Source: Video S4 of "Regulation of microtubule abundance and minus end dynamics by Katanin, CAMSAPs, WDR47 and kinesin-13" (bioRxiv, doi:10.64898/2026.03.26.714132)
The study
The authors mix purified proteins with dynamic microtubules on glass, without cells, to test how the severing enzyme katanin, minus-end-binding CAMSAPs, WDR47 and the kinesin-13 depolymerase MCAK act alone and together.

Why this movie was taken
It compares four mixtures, all with 5 nM mCherry-MCAK. Microtubules grow from GMPCPP-stabilised seeds fixed to the coverslip, in 15 µM porcine brain tubulin, filmed by TIRF. Top row ("Control" label at left): no CAMSAP3; bottom row: 40 nM GFP-CAMSAP3. Left column: flow-in without katanin; right column: flow-in with 100 nM katanin p60/p80C. Tubulin is yellow, MCAK magenta, katanin cyan; GFP-CAMSAP3 is also yellow, so colour alone does not separate it from tubulin. The printed clock runs from 00:00 to 20:00 min; the new mix is flowed in at about 5 min. Images were taken every 3 s. Scale bar 5 µm. Whether MCAK is already present before flow-in in the top row is not explicit in the text.

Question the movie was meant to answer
How do the number, length and appearance of microtubules change over time in each mixture, and do the four panels differ?

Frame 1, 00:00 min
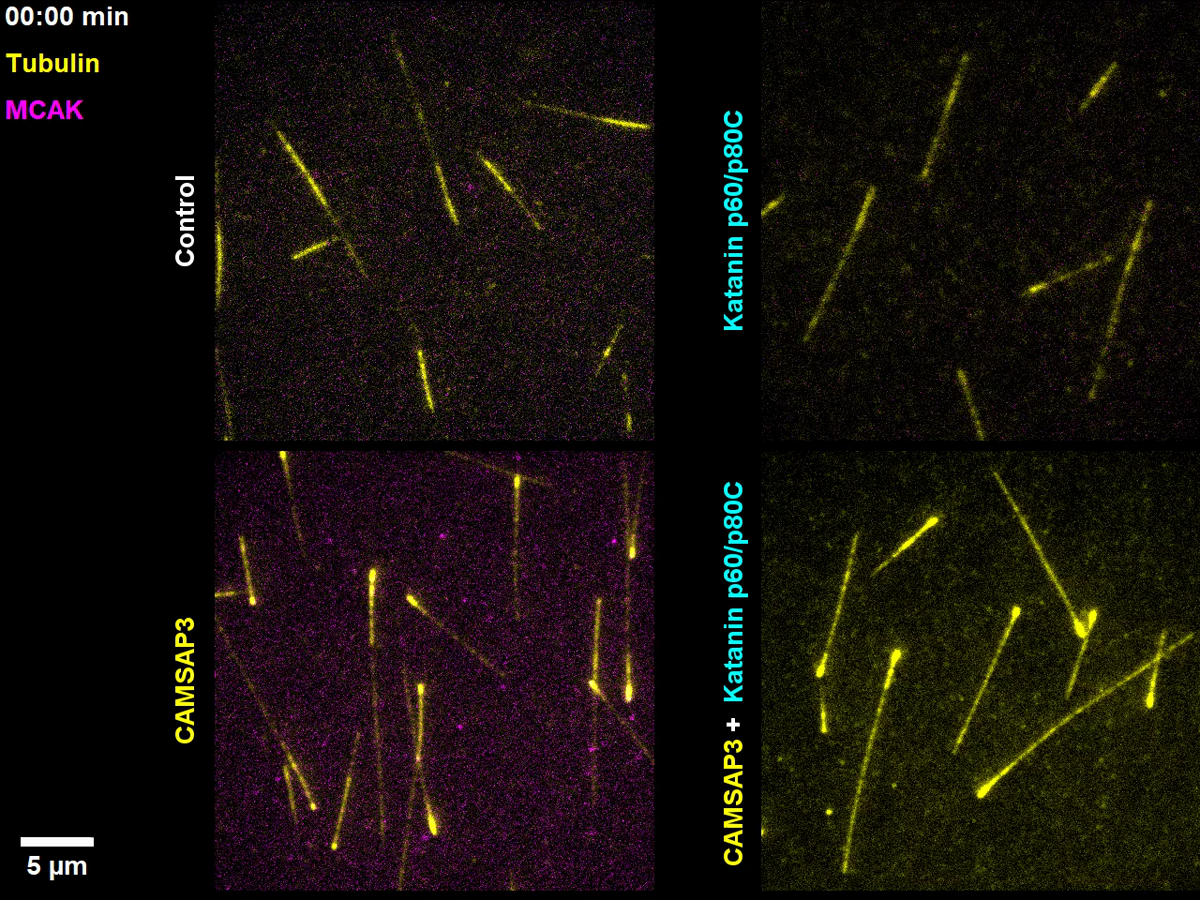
Purified microtubules are growing here from GMPCPP-stabilised seeds. Free GTP-tubulin adds quickly at plus ends and slowly at minus ends, and either end can switch to shrinkage when its GTP-tubulin cap is lost. From other work, MCAK uses ATP to peel tubulin from both ends, katanin p60/p80C pulls tubulin out of the lattice until it breaks, and CAMSAP3 holds and stabilises the minus-end lattice. Each cut makes a new plus and a new minus end, so severing could multiply microtubules if the pieces survive or destroy them if MCAK wins. The experiment asks whether CAMSAP3 tips that balance.

Flow-in is still about 5 minutes away, so the katanin labels name what is coming. All four mixtures hold separate, mostly unbroken filaments several micrometres long. Without CAMSAP3, many show a brighter stretch, probably the seed, with fainter dynamic extensions, some on both sides. With CAMSAP3, most carry an intense cap at one end, fitting GFP-CAMSAP3 on the minus end and marking polarity, though seed and CAMSAP3 signals can overlap. MCAK appears only as diffuse haze and scattered specks, clearest in the CAMSAP3-only mixture, without obvious enrichment on microtubules; this cannot settle whether it is present in the top row yet.

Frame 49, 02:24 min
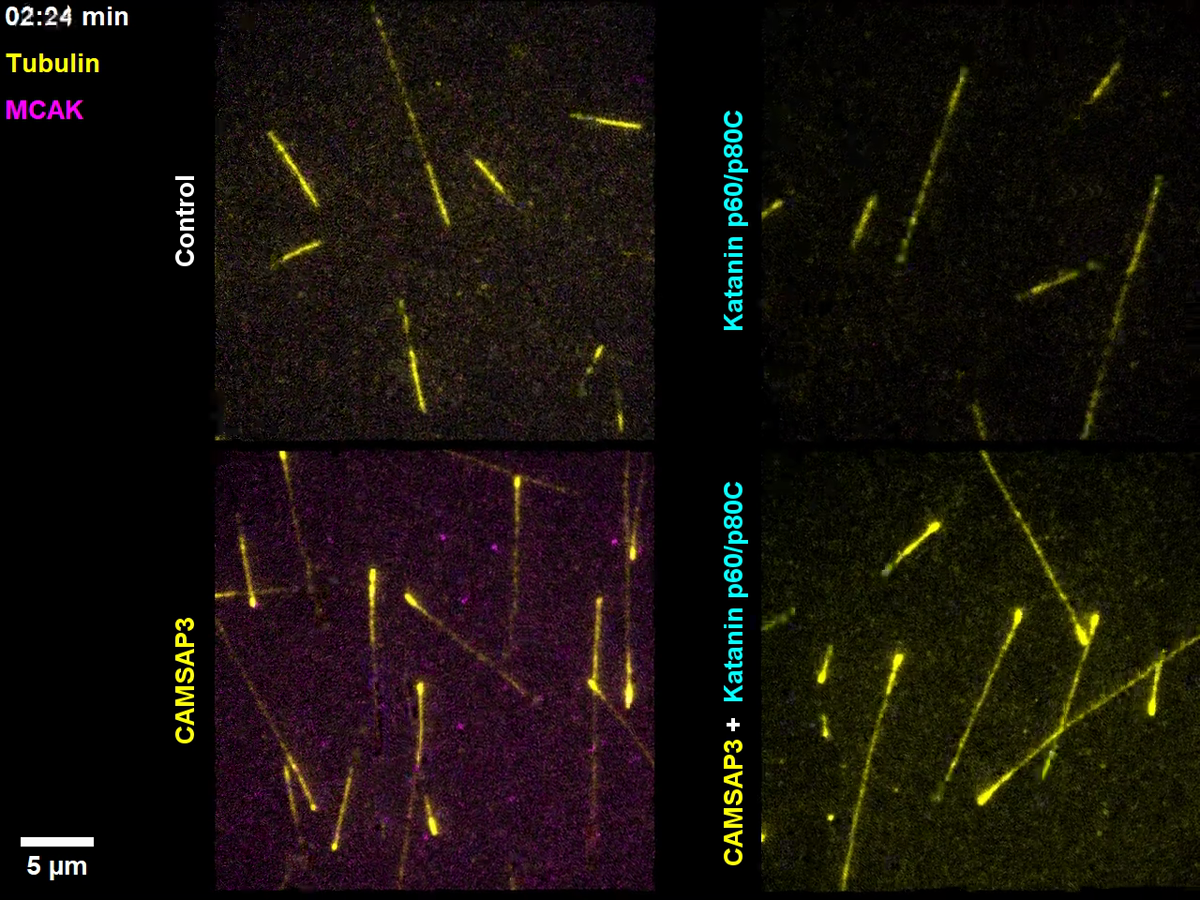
Before flow-in, these microtubules are undergoing dynamic instability: GTP-tubulin extends them until a cap is lost and the GDP lattice collapses back. In the mixture awaiting katanin, one filament lengthens by roughly 2 µm/min, while a neighbour loses about 10 µm in under 20 s and stops at a short remnant. In the control, several extensions disappear down to bright stretches that survive, and some of these regrow, including one near the upper edge. That supports reading the stretches as GMPCPP seeds, whose barely hydrolysed lattice resists collapse and templates new growth.

CAMSAP3-containing microtubules also catastrophe: before katanin arrives, one filament loses its long extension while its bright end remains. Most caps stay put as the opposite ends grow or shrink, consistent with CAMSAP3 holding minus ends while leaving plus ends dynamic.

MCAK still shows no clear enrichment on microtubules, and because catastrophes also occur spontaneously, they do not establish its presence in the top row.

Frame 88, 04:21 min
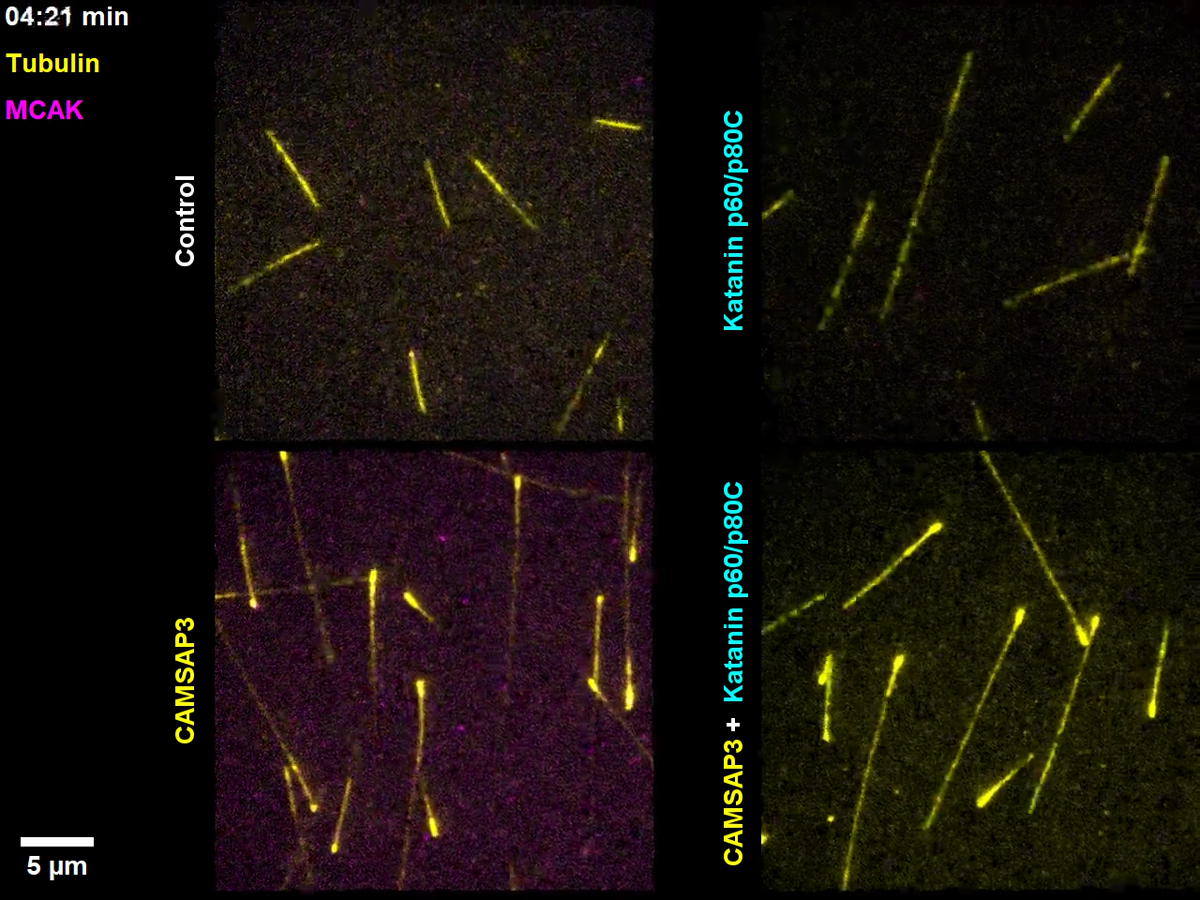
Dynamic instability still governs all four mixtures just before flow-in, with steady tubulin addition interrupted by sudden collapse. Several ends gain roughly 2-3 µm/min. In the control, by contrast, one filament loses about 11 µm in no more than 21 s and a second collapses later, each stopping at a brighter stretch, as expected when GDP lattice peels back to a stable seed.

In the mixture awaiting katanin, a long filament loses its fast extension while its other end has gained under 2 µm, probably slow minus-end growth. CAMSAP3 does not prevent such collapses. One filament in each CAMSAP3 mixture shrinks back toward its bright end, and the one awaiting katanin regrows from its remnant. The surviving caps fit minus-end protection with plus ends left free.

Loss proceeds from ends, with no clear internal breaks, and MCAK still shows no obvious enrichment. Later breaks or loss of the remnants would therefore depart from this baseline.

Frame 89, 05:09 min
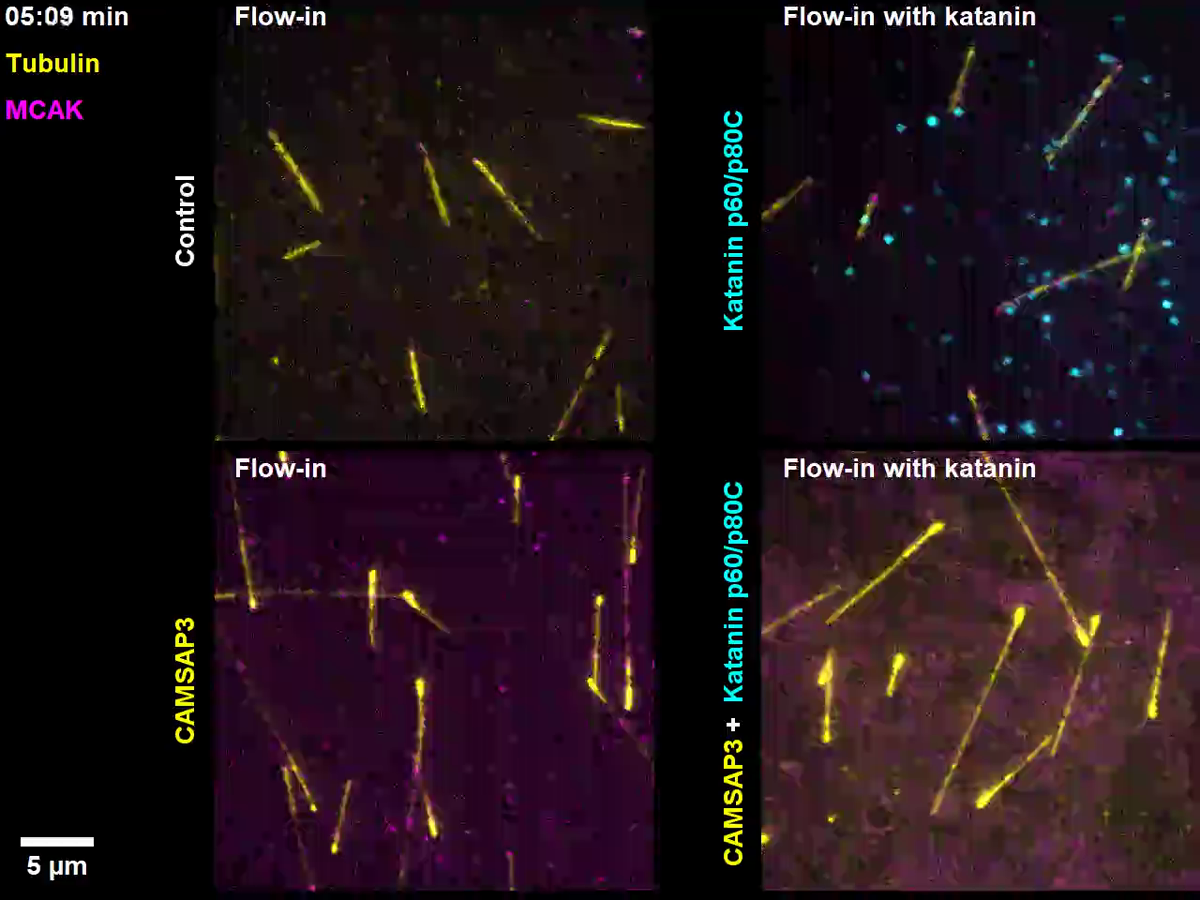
Katanin has reached the katanin-only mixture, where numerous discrete spots sit on the glass and on or beside microtubules. MCAK now also marks several filament ends there, and faintly one end in the control; this is the first sign of MCAK on microtubules in the top row, though not proof that it arrived with the flow.

Without CAMSAP3 but with katanin, one filament drops from about 19 to 5 µm and another from 9 to 3 µm, while others lengthen by 1-2 µm. Katanin damage or MCAK could be promoting these losses, but long extensions also vanish in both mixtures without katanin, so spontaneous catastrophe or a disturbance from the flow remains possible. No internal gaps are resolved.

With CAMSAP3 and katanin, one filament loses about 13 µm down to its capped remnant, another loses 4 µm, and two grow. MCAK haze rises, but no clear katanin spots appear yet, perhaps because delivery differs or bright CAMSAP3 masks them.

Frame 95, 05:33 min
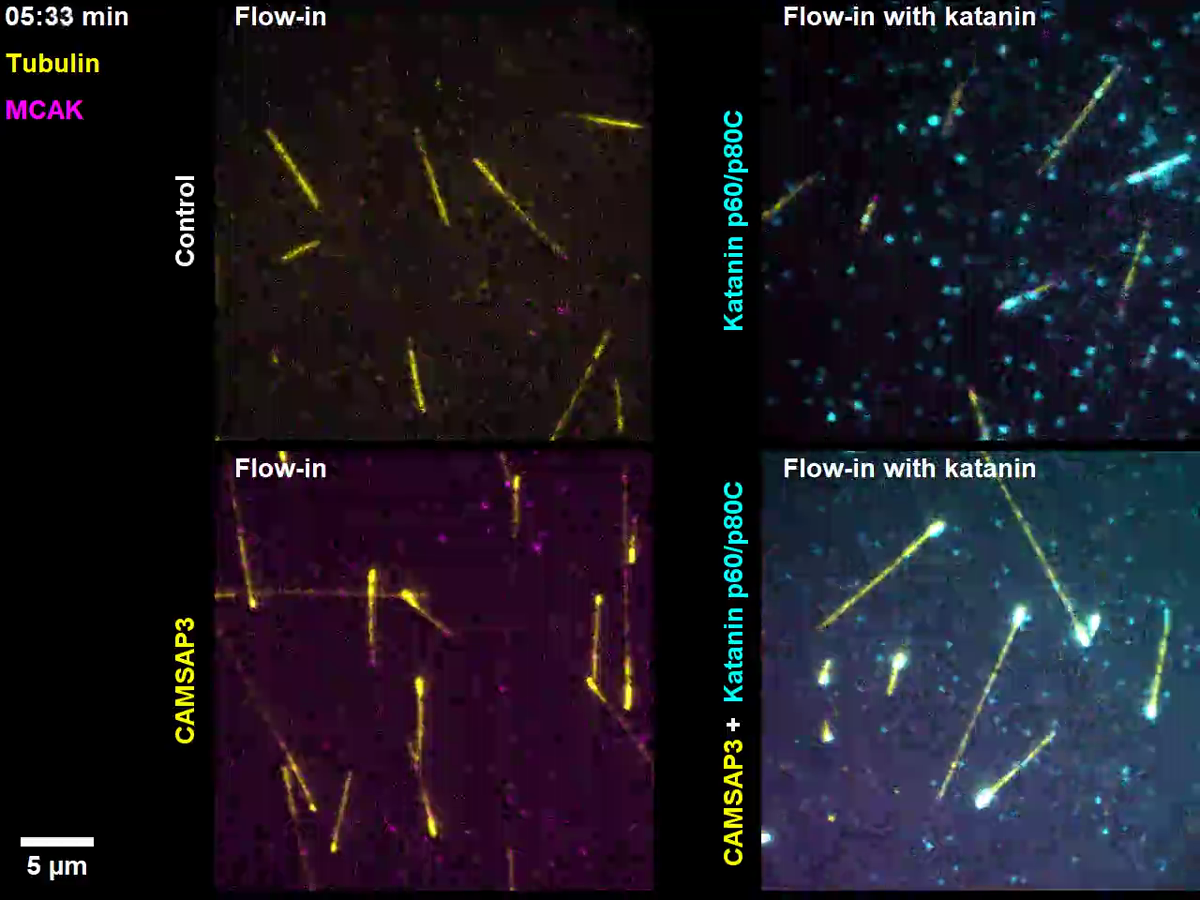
Katanin has now reached the CAMSAP3 mixture, where it concentrates on the bright ends. Between 05:24 and 05:33 its signal rises across that panel and most strongly on the CAMSAP3 caps, so late arrival, more than masking, explains its absence in my last note. In other work CAMSAPs bind katanin p60/p80 directly, so the caps are probably recruiting it. Despite this loading, they remain. One plus end had already lost about 9 µm back to its cap before katanin became visible, so that loss cannot be credited to katanin.

Without CAMSAP3, katanin instead occupies the lattice and glass. One microtubule shrinks from about 12 to 4 µm, mostly within about 10 s, leaving a katanin-coated remnant. Nearby, a filament of about 6 µm appears between 05:15 and 05:18, far too fast for growth, so it landed from solution; katanin coats it within seconds. Two others gain 1-2 µm. No internal cut is resolved, so lattice damage or MCAK could drive this end loss, or it could be spontaneous catastrophe.

Both katanin-free mixtures mainly persist or grow; one control end gains about 2 µm.

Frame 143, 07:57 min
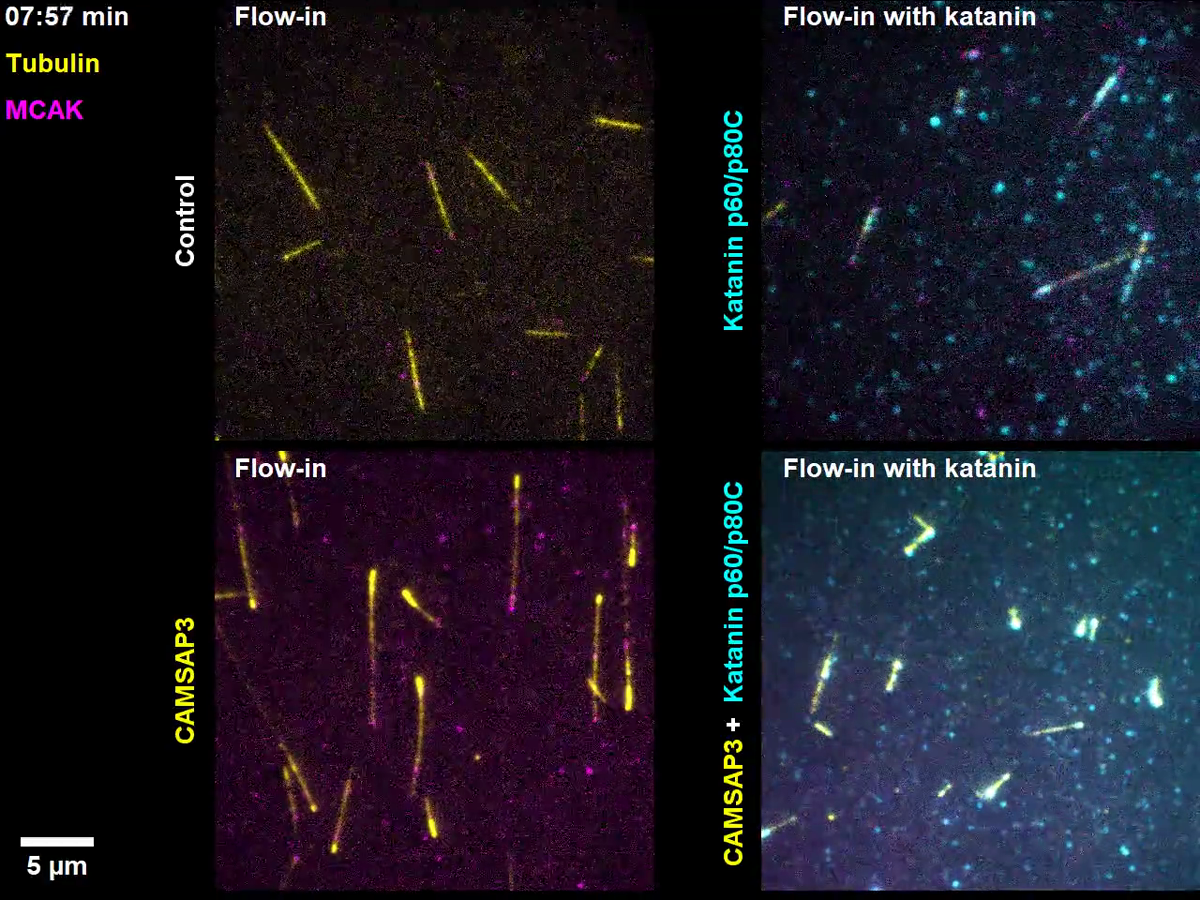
Katanin is shifting the CAMSAP3 mixture from long microtubules to short, capped ones, and now visibly cuts one. A katanin spot sits on this long filament, about 6 µm from its cap; a gap opens there at 06:54, another opens beside the cap 3 s later, and both freed pieces shrink away by 07:27. Severing here therefore destroys polymer. Three other extensions lose roughly 4 to 13 µm from their free ends without a resolved cut. Most caps survive. Pieces of about 2 µm also appear within single 3 s intervals, at 05:51 and 06:39, so some fragments land from solution, whereas a branch at the upper cap grows in place.

Without CAMSAP3, katanin-treated microtubules keep cycling but look less secure. One filament grows about 6 µm at one end while its katanin-coated opposite end retreats about 2 µm, suggesting slow erosion, or sliding. Another dwindles until only an MCAK spot remains, unlike the earlier collapses that stopped at seeds; the heavily coated filament shortens from an MCAK-marked end and is gone by 06:36.

Katanin-free microtubules mostly persist with ordinary catastrophes and regrowth. With CAMSAP3 alone, two extensions gain 4-5 µm, and MCAK now marks growing ends opposite the caps, so at this concentration its presence does not prevent growth.

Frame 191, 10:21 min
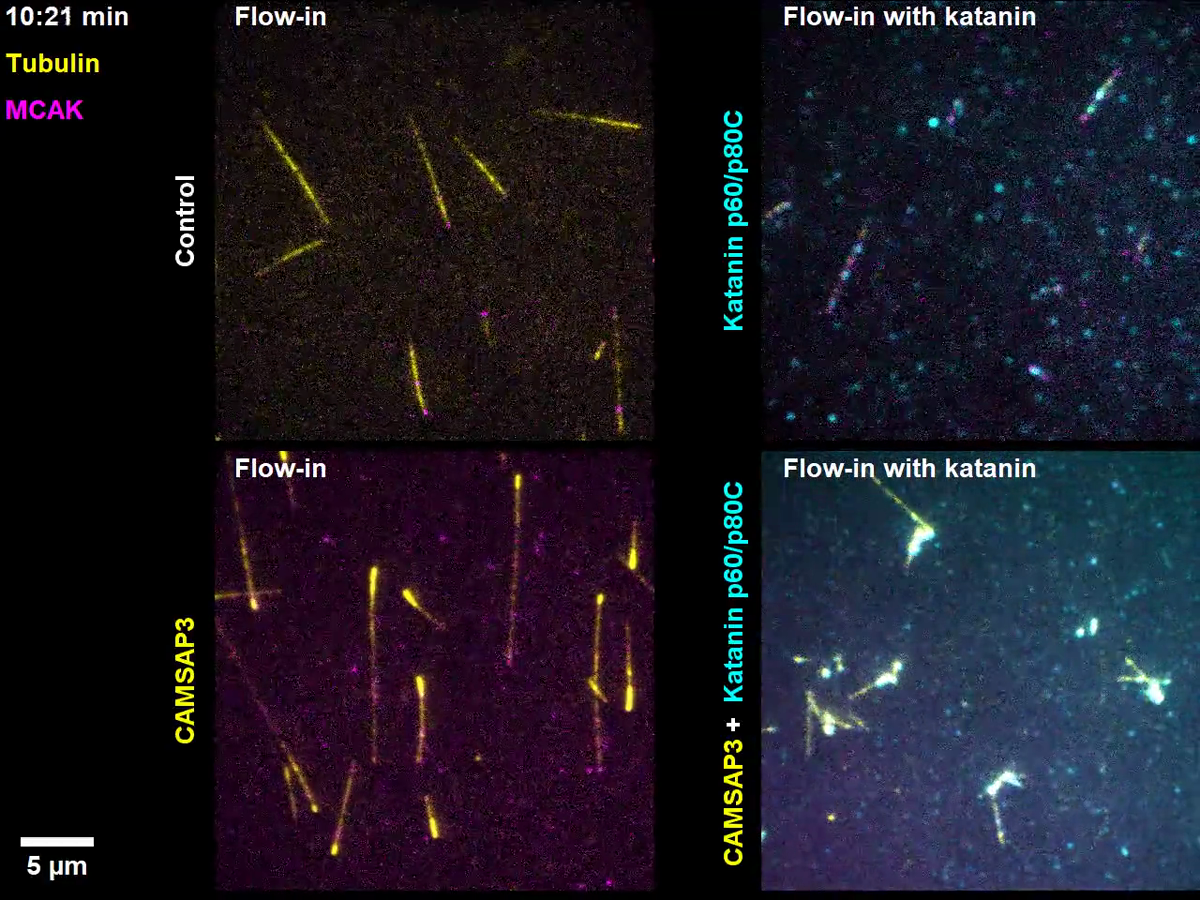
With CAMSAP3 and katanin together, microtubules now multiply locally around the caps. The single bright remnant near the right edge becomes a cluster with several short branches, and the left group gains multiple pieces and diverging filaments. The branch on the upper cap grows to over 5 µm, so at least some are dynamic microtubules. In the left group, a filament breaks just below its cap between 09:45 and 09:51, and the stretch beyond the gap is still in place at 10:21, unlike the cut pieces lost earlier. Katanin therefore makes fragments that can persist, probably because CAMSAP3 protects their new minus ends. CAMSAP3-driven nucleation or capture of drifting fragments could also contribute. Multiplication is uneven: several isolated pieces and extensions disappear, and so does one central cap.

Katanin alone gives turnover without this gain. One filament reaches roughly 10 µm, then collapses between 09:33 and 09:57 to a fragment of about 2 µm; its crossing neighbour also dwindles, while another grows about 2-3 µm despite bearing MCAK and katanin.

Katanin-free microtubules keep cycling, with extensions gaining up to about 4 µm. One control filament vanishes entirely, but it had appeared only after flow-in and probably had no attached seed; the seeded remnants survive.

